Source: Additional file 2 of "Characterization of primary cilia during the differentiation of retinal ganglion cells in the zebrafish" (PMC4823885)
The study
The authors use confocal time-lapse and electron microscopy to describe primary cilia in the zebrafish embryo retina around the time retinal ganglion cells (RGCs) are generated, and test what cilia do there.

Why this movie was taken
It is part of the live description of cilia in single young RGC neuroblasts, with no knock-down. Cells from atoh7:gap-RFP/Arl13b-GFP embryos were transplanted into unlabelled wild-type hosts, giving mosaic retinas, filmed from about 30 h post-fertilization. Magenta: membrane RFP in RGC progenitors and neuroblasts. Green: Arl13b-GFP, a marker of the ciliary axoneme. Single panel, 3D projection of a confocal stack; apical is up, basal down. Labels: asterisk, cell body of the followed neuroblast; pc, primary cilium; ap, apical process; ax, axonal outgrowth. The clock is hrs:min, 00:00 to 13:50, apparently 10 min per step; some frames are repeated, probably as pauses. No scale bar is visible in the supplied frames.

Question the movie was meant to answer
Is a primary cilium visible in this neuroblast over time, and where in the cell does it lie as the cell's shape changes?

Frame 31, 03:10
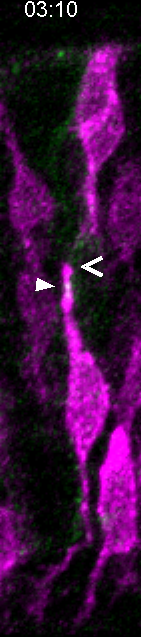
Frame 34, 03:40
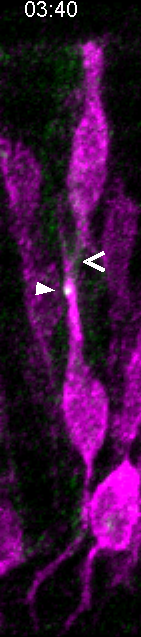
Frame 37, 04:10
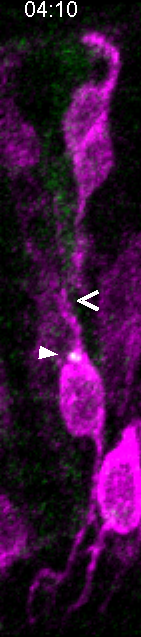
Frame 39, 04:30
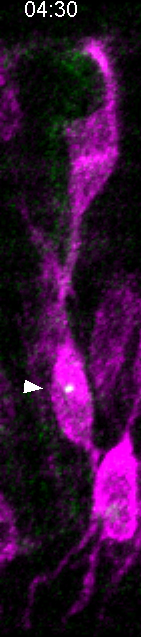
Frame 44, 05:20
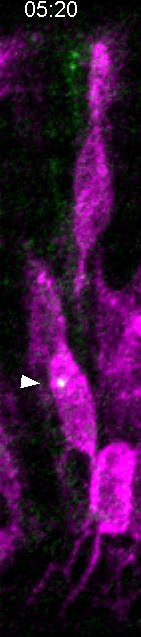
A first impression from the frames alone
The cilium enters the soma ahead of the last apical membrane. Seen: at 03:30-03:50 the Arl13b spot sits behind the process tip. At 04:10 it abuts the soma while a thin thread still extends well beyond it. By 04:20-04:30 it lies inside the soma outline, with tapered membrane remaining apically. Known: the cilium is templated by the mother centriole, so the centrosome probably moves with it. Inference: the centrosome is pulled inward, for example by cortical dynein, rather than only riding a shortening tip. This would separate ciliary retrieval from membrane absorption.

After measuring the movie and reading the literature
Cilium reaches cell body before tip disappears
In one young retinal neuron the cilium slides down into the outline of the cell body within about 20 minutes while a thin strand still points upward, but a neighbouring cell's process lies along the same line, so the strand may not belong to this neuron.

What could not be tested comes first. Only a projection is available, so the strand above the cell body cannot be traced in depth, and there is no centrosome label, motor label or perturbation. The one ownership test I could run did not settle the matter.

A newborn retinal ganglion cell pulls in a long apical process with its cilium usually at the tip. The question was whether the cilium goes into the cell body before the last of the process is absorbed. In 1 of 1 cell the basic observation holds. Frames 33-39 are unique and the green spot is far above background. Between 04:00 and 04:20 it moves 63 pixels basally, about 8 micrometres on my scale from Fig. 3b, while the shoulder of the cell body hardly moves. The authors' markers place the tip 56 and 74 pixels above the cilium at 04:10 and 04:20, against 26-30 earlier. One correction: at 04:00 the cilium is almost at the tip, in a small bulb, so no steady lag simply continues.

Whose strand is left? In frames 37-38 the soma-attached part has about twice the contrast of the part above, which favours this cell. But the step returns near the same row in frame 40, after the paper plots retraction as over, and in frames 39-43 a strand joins the upper cell to this soma. The first reader's own refutation is alive. In a projection, 'inside' may also mean on the near or far face.

In Additional file 3 the cilium runs well ahead of the tip and reaches the soma top while the tip arrow is 24 pixels above, but does not go deep. In Additional file 4 no tip beyond the cilium can be distinguished. Lag: 1 of 2; deep entry: 0 of 2.

The paper covers most of this: basal movement of the cilium in two cells, and later loss of apical position in half of the scored cells. The Fig. 4 row that fits this cell has the non-apical phase starting as retraction ends. The Discussion says the cilium stays apical throughout retraction in all cells, which the movie's arrows at 04:10-04:20 mildly contradict. Earlier centrin imaging kept the centrosome at the tip in 20 of 20 cells, nearing the nucleus just before completion.

I read this as the start of a reported non-apical phase. A lead of one or two frames is plausible but unproven in one cell, and dynein pulling is untested: reshaping of the soma or a passive fibre explains the same pictures.

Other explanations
(1) The strand is the upper cell's basal process (or the edge of the dim cell to the left), and the cilium was at or near the true tip throughout. For: at 04:00 the cilium sits in a terminal bulb and a dim strand already extends above it; a strand joins the upper cell to the soma in f39-43; the contrast step stays near row 308 in f40. Against: in f37-38 the soma-attached part has about twice the contrast of the part above, and the authors marked it as the tip. About 0.45. (2) The strand is a passive remnant or retraction fibre of this cell; no special pulling needed. About 0.35, a form of the best explanation without its cause. (3) The cilium slid over the soma surface by rotation or reshaping rather than entering: the soma rounds between 04:00 and 04:10, and depth is lost. About 0.4, not exclusive. (4) Drift, repeated frames or noise: rejected. About 0.03. (5) Two different Arl13b spots swapped: only one strong peak in the cell in each of f33-39, but 10 min steps leave it possible. About 0.05.

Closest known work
PMC4823885 (opened, source): cilium position uncoupled from the tip in 2 cells, before detachment, with the tip catching up; non-apical cilia after retraction in half of scored cells. PMC1636330 (opened, passages): nearest other paper. GFP-centrin in zebrafish RGCs stays at the retracting tip in 20 of 20 cells and approaches the nucleus on its apical side only just before retraction completes; 2 of 20 went lateral about 1.5 h after retraction. Same late approach; differs in that no lag behind the tip is described, and its 20 of 20 counts against a general lag. PMC7252506 (opened, passages): chick neural tube, Arl13b particle at the tip elongates and ends close to the cell body; no entry ahead of the tip in the passages read. PMC5653239 (opened, passages): centrosome moves basally through a thinned membrane bridge at abscission, dependent on actomyosin and microtubules; same idea of active retrieval, but at the start and at the apical surface. PMC2988773 and PMC9658458 seen in search only. Left as new: at most a 10-20 min lead of the cilium over the last apical strand at the end of retraction, in one cell, unproven.

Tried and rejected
An automatic soma apex (first sustained width at or above 14 px along the ridge) gave erratic rows in f34-36, f39 and f41 because saturated or overlapping cells widened the mask; I read the shoulder from the width tables instead, a less strict measure. The contrast step as a tip detector agreed with the authors' marker in f31, f33-35 and f38, was 11 px off in f37, failed in f36, was inverted in f39, and gave the same row in f40 after plotted retraction end, so it cannot settle ownership. Repeated frames and noise rejected. Five searches found no paper stating that the centrosome enters the soma before the process tip in delaminating neurons; this is a limited title-and-abstract search.

